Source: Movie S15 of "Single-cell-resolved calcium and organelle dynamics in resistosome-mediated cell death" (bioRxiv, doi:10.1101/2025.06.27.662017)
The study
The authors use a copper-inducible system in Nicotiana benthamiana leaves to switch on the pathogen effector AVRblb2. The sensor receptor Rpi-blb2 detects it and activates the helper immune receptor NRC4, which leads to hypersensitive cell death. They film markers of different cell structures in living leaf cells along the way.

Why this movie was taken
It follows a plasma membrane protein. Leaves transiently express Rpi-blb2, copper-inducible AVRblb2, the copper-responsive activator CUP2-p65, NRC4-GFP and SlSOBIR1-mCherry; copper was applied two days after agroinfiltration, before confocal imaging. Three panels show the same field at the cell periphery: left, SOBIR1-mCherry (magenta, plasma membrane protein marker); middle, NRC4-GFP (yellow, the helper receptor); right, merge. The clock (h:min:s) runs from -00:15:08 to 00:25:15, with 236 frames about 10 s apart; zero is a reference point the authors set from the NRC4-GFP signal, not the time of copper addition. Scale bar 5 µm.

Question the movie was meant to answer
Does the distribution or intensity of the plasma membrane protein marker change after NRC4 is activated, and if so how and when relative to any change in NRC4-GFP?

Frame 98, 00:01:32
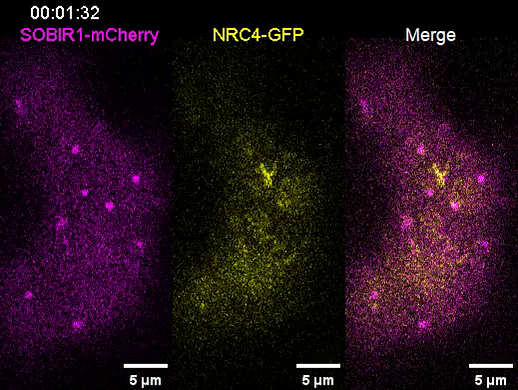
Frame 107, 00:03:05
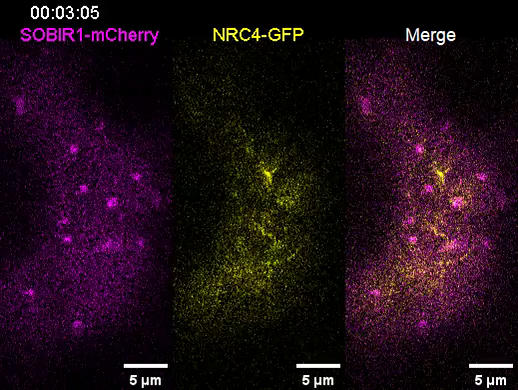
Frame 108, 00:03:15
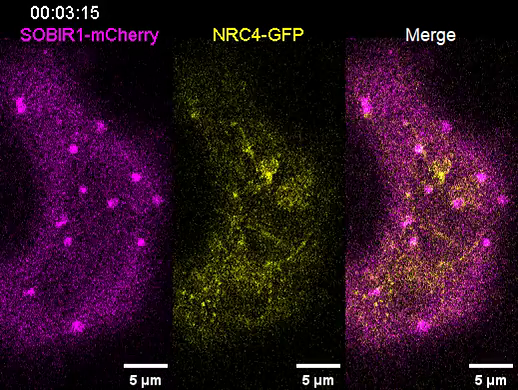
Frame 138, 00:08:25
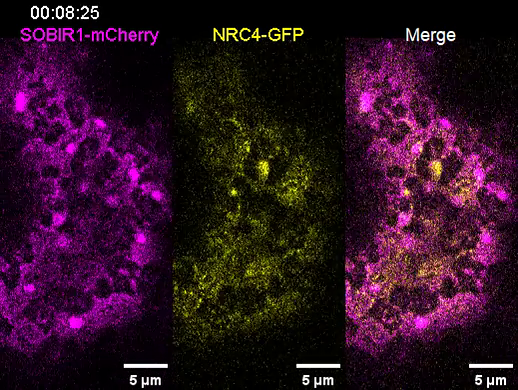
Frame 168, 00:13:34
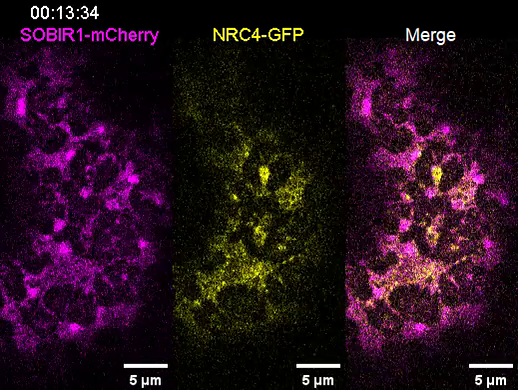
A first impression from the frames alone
The continuous SOBIR1 sheet turns into a foam-like mesh of rounded gaps that widen and merge within about five minutes. Seen: SOBIR1 is continuous at 05:29, has small gaps near the margin around 06:42, and is riddled with rounded gaps by 07:54 and 08:25. Frame 135 cuts deeper and shows holes in the lobe sides too, so this is not confined to the outer face. Gaps have smooth round borders, and larger ones keep faint textured SOBIR1 inside. By 10:59 they have merged into islands and bridges that then barely change. Inference: rounded borders and residual signal favour swollen vesicles or vacuolar lobes pushing membrane out of plane, or patchy peeling from the wall, over true holes. This is the movie's largest change in the membrane marker and follows NRC4 reorganisation by roughly 6-7 minutes. The notes say a companion dye-stained cell kept a continuous sheet, so marker or cell differences need explaining.

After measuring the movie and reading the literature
Dying plant cell's surface layer opens into mesh
In one dying leaf cell, about six to eight minutes after the immune receptor NRC4 clusters, the smooth layer of a membrane protein opens into a mesh of rounded gaps that also lack NRC4, a change the authors already report and draw and whose physical cause is untested.

What is missing comes first. No movie images SOBIR1 with a membrane dye or a wall stain in the same cell, and no NRC4-inactive control was opened. The cause of the mesh is therefore untested, and the one dye movie speaks against simple peeling of the membrane.

The observation holds in the single SOBIR1 cell filmed. The layer is continuous with bright spots, then rounded gaps open near the margin and later in the neck. Rim gap fraction is below 0.01 through frame 125, 0.03 at 06:42, 0.21 at 08:25 and about 0.30 from 12 minutes. Gaps become larger and fewer, and the pattern freezes at about 11-12 minutes. The plane moves deeper as gaps appear, but two earlier deep excursions show an unbroken rim. The centre cannot be timed.

The finding is already in print. The text reports a reticulate pattern 6-7 minutes after the first domains, and Fig. 6C shows this cell with both channels. Fig. S14A adds one more cell as a still, and Fig. S15 draws the gapped membrane.

What I can add is small. NRC4-GFP is depleted from the same gaps: correlation 0.72, against a maximum of 0.18 for shifted images, and colour bleed-through is too low to explain it. The mesh is thus not a SOBIR1-only change in this cell. In one S18 cell a tonoplast marker and NRC4 form a similar mesh between 5 and 8.5 minutes, which Fig. S11D already shows as falling tonoplast coverage. Two neighbour boxes there stay ungapped, but a third does not, and neighbour correlation can be high without gaps, so that comparison is only moderate.

Against a whole-cortex account, FM4-64 in the S16 cell remains continuous while NRC4 meshes. The same measure detects imposed dye gaps as deep as the SOBIR1 gaps, so deep dye gaps are absent; shallow ones would be missed. That mesh also forms earlier, at 2-3 minutes, so the cells may not be equivalent. FM4-64 labels the Hechtian reticulum in plasmolysed moss, so a peeled membrane should have looked gapped unless dye sat in the wall.

I put whole-cortex gathering into a network at about 50%, and protein exclusion over a continuous lipid sheet at 30%. Swollen vesicles, the reader's preference, have no direct support; true holes have no entry test. The reader was right on form and roughly right on timing; the mechanism cannot be told from these movies. A Hechtian-like network is a resemblance, not a result.

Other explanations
1. Protein exclusion within a continuous lipid sheet (authors' text), about 30%. For: FM4-64 result above; dye 98 at NRC4 gaps vs 118 on mesh, 125 vs 137 before. Against: a different cell, no SOBIR1 in it, earlier mesh (2-3 min); dye in the wall not excluded. NRC4 leaves the SOBIR1 gaps too, so not SOBIR1 alone.
2. Swollen vesicles or vacuolar lobes displacing the cortex (first reader), about 12%. For: round borders, residual signal, rounded bright-field bodies in S3. Against: no clear match of those bodies to NRC4 gaps by eye (unquantified); S18 gaps persist in a z-projection of unknown depth.
3. True bilayer holes, about 5%. The summary drawing Fig. S15 labels a holed membrane as lost integrity. Against: continuous dye in S16. No entry test.
4. Focus or display artefact, about 3%. Against: unbroken rim at two earlier deep excursions and persistence to frame 193. It does blur central timing.

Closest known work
Source preprint (opened): same cell, mesh, timing; S11D shows the tonoplast-marker mesh. Left over: only the measured sharing of gaps by SOBIR1 and NRC4 and its link to S18.
PMC5853952 (opened in part), nearest independent paper: plasmolysis leaves anchored plasma membrane as a Hechtian reticulum in Arabidopsis and N. benthamiana. Same: network at the wall face. Differs: osmotic trigger, no immune receptor or death.
PMC7238208 (opened in part): moss plasmolysis; FM4-64 labels Hechtian reticula, so simple peeling predicts gapped dye, not seen in S16.
PMC8442688, PMC4844282, PMC10410763: search listings only, not opened. Six searches gave no other report of this mesh; absence is weak evidence.

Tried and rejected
SOBIR1 puncta as anchors: first test (11 puncta) p 0.003, but with 14 earlier puncta and edge-matched controls 0.306 vs 0.305, p 0.51; other definitions p 0.28 and 0.24. Rejected.
Earlier brightness as predictor: site ratio only 0.94-1.09 up to frame 124.
S3 refractile bodies as the gaps: no clear match by eye.
Focus alone and bleed-through: rejected as sole cause.
My earlier statement that S18 neighbours show no rise: narrowed, because one of three neighbour boxes does; that box may include cell borders.

